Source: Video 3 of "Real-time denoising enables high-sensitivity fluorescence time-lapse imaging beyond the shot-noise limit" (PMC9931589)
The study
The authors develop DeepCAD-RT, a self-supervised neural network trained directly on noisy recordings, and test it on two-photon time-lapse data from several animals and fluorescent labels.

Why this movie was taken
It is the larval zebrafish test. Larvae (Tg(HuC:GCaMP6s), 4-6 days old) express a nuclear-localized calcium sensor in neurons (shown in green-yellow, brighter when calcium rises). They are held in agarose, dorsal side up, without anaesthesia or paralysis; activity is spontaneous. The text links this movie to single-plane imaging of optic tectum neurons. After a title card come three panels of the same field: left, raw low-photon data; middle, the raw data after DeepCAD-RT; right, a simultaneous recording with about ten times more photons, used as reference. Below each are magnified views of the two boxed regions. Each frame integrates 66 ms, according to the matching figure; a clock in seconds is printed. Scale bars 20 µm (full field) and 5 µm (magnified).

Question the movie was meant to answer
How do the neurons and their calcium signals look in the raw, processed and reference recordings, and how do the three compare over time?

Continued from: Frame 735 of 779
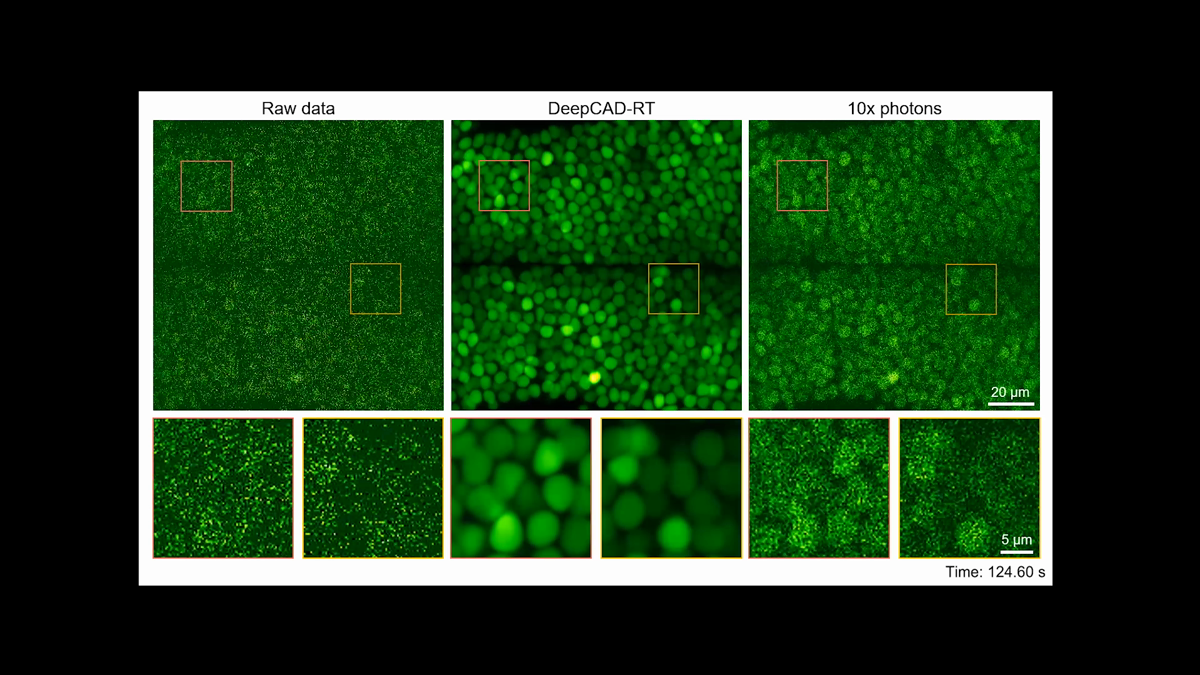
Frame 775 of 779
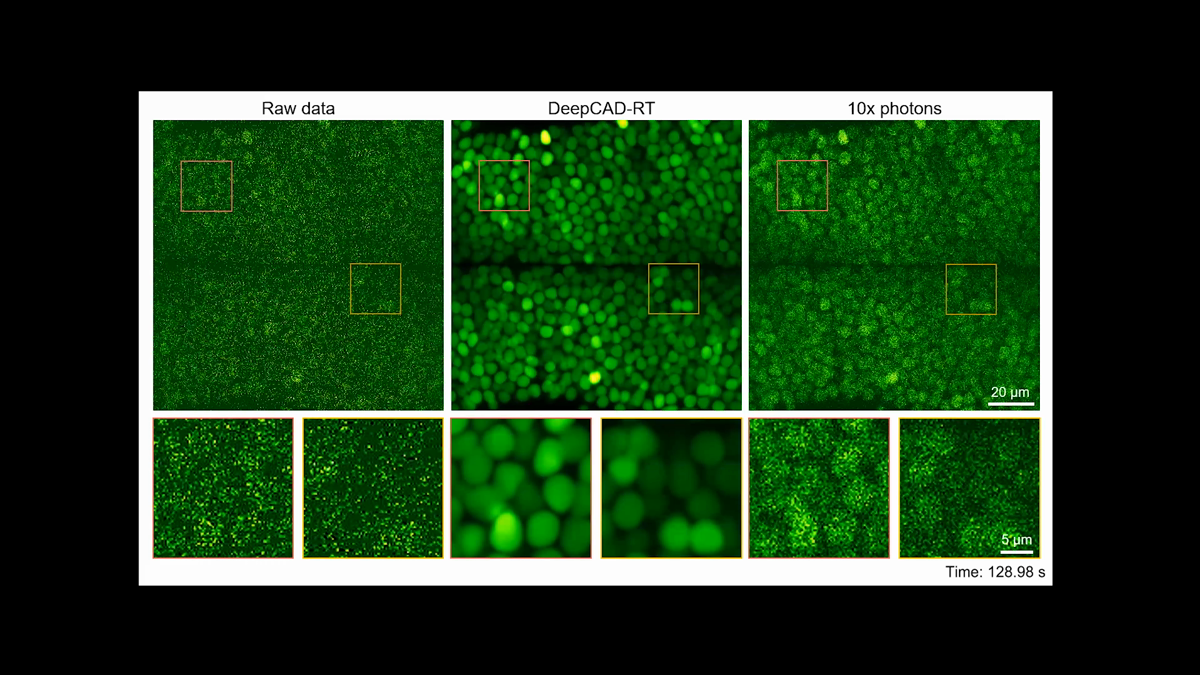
The outer-edge group across the probable midline begins firing as the recording closes. Its leading neuron, no brighter than its neighbours until about 127.5 s, stands out by 128.3 s and is the brightest in the processed field at 128.98 s, when the border neuron some 35 µm away is also bright. A third cell, on the outer border of the first boxed region, has been climbing since about 127.9 s. The reference shows all three and the raw panel gathers photons at the first, so bursts probably let calcium in. Nearby nuclei hold position, which argues against a twitch. The same cells rose together in earlier episodes, so their shared onset is unlikely to be coincidence.

In the second boxed region, the lower neuron falls from a small peak near 125.9 s to about the level it held when quiet at 100-103 s, while its touching neighbour climbs from about 126.8 s and matches it by 128.98 s. The two are equal because the lower one has gone quiet, so this resembles their earlier handovers, though chance remains possible. The persistently bright lower-edge cell and the first region's lower nucleus remain high.

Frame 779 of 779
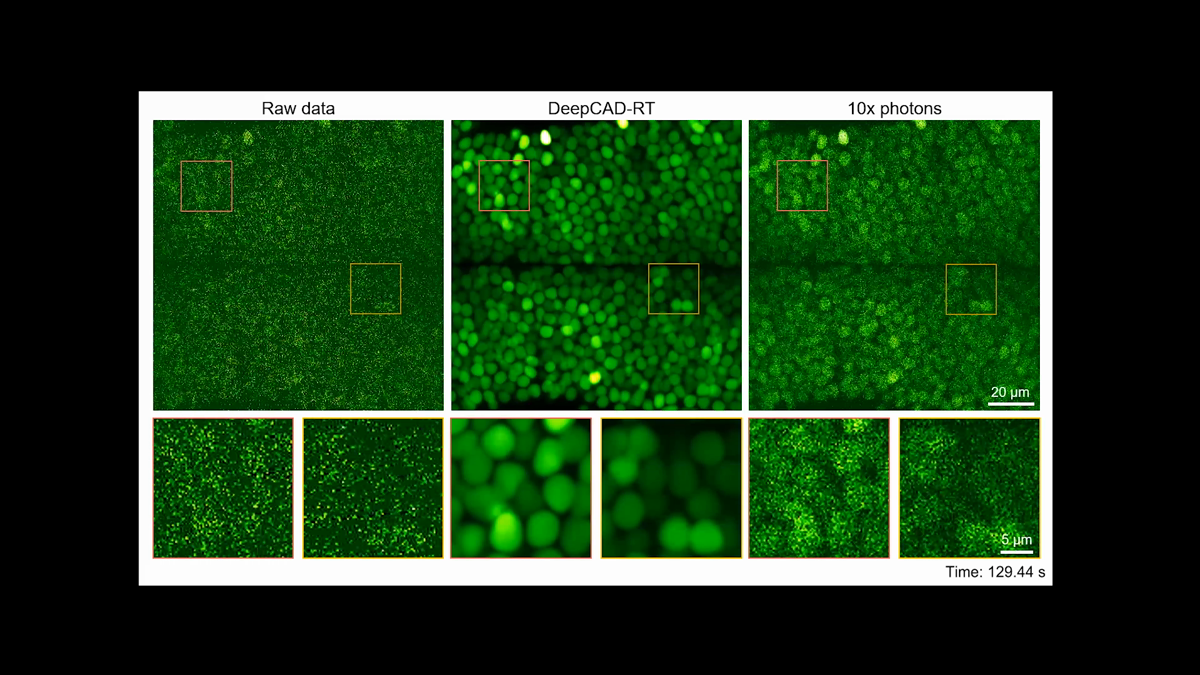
The neurons near the outer edge across the probable midline brighten as a local group. The leading cell reaches the highest signal in the field by 129.44 s, about three times its level two seconds earlier in the reference, and at least three others within about 15 µm or little more, including one at the first boxed region's outer border, brighten over the same 0.46 s. The border neuron 35 µm away and a cell on the far side of that box climb too. The reference shows the gains, and surrounding nuclei keep their brightness and position, so neither processing nor a twitch or focal shift explains them well. Bursts are probably still bringing in calcium faster than it is cleared, because nuclear GCaMP6s is still rising.

These are the cells that peaked together near 88.5, 103.5 and 117-120 s. A group that returns with largely the same members fits shared input or recurrent excitation better than independent firing, though imaging alone cannot choose between those two.

In the second region, the touching pair stays matched and the first region's lower nucleus remains high. The recording stops during the rise, so neither the group's decay nor any wider spread can be seen.

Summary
Neurons, probably in the optic tectum, carry GCaMP6s in their nuclei. Spiking admits calcium, some reaches the nucleus and binds the sensor, and fluorescence rises, then falls as calcium is cleared; clear transients here lose half their rise in about 0.7-2 s. At first only fading from earlier firing was visible. Near 57.1 s about 31 of some 200 nuclei in one half were raised together, with none in the other half. At 63.89 s the larva twitched, blurring and displacing the whole field for one exposure and leaving it about 0.2 µm off; slighter single-exposure jolts followed at 64.8, 73.0, 78.1, 90.0 and 102.2 s. Activity was otherwise sparse. The boxed lower neuron brightened repeatedly, with peaks near 73.6, 89, 96.4, 107.5 and 119 s. Across the probable midline, a small outer-edge group was active together near 88.5, 103.5, 117-120 and from about 128 s, still rising at 129.44 s. No whole-population burst appeared.

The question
The movie answers clearly how the neurons look and only partly how faithfully their dynamics are kept. Raw exposures show mostly scattered photons, with only the brightest nuclei emerging as clusters (frames 103, 545, 779). DeepCAD-RT separates most nuclei as smooth discs, in places matching the grainier high-photon reference. The main transients appear in both: the first assembly (frame 121), the outer-edge group (411, 545, 779). For the 30 most variable nuclei, displayed brightness in the processed panel follows the smoothed reference closely (median correlation 0.95). Very brief events are not kept: the twitch at 63.89 s (frame 187) is plain in the raw data and the reference but absent from the processed panel, and around it one bright nucleus already dims in the processed view before the reference does. The reference is itself noisy, no traces are plotted, and display scaling and video compression limit amplitudes, so weak events cannot be judged.

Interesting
First, the outer-edge group looks like a recurring assembly. In the reference, pairs among its cells correlate at about 0.4-0.8 over the recording, and for none of the eleven pairs tested did any of 2,000 random time shifts reach the observed value. Two of them, 35 µm apart, also flash together at 55.9, 67, 70 and 77.8 s. Recurrent excitation or shared input could bind them. Confidence is fairly high for the recurrence and low for its cause; activating one cell optogenetically would test coupling.

Second, three nuclei dropped by 25-38% exactly at the twitch and recovered over several seconds, while the leading outer-edge neuron began to rise within half a second. A focal offset probably explains the drops. Compact tectal assemblies can accompany tail movements in other larvae [PMC6021757], so the rise might be movement-related, but one twitch is too few. Tail tracking, with a calcium-insensitive nuclear label to report focus, would separate these.

Third, touching neurons in the second boxed region seem to trade activity near 66-69, 108-109.5 and 126-129 s. Their reference signals are only weakly opposed (correlation about -0.18), which random time shifts match in about one case in five, so chance is enough; confidence in local inhibition is low. Paired recordings, or blocking GABA-A receptors, could test it.

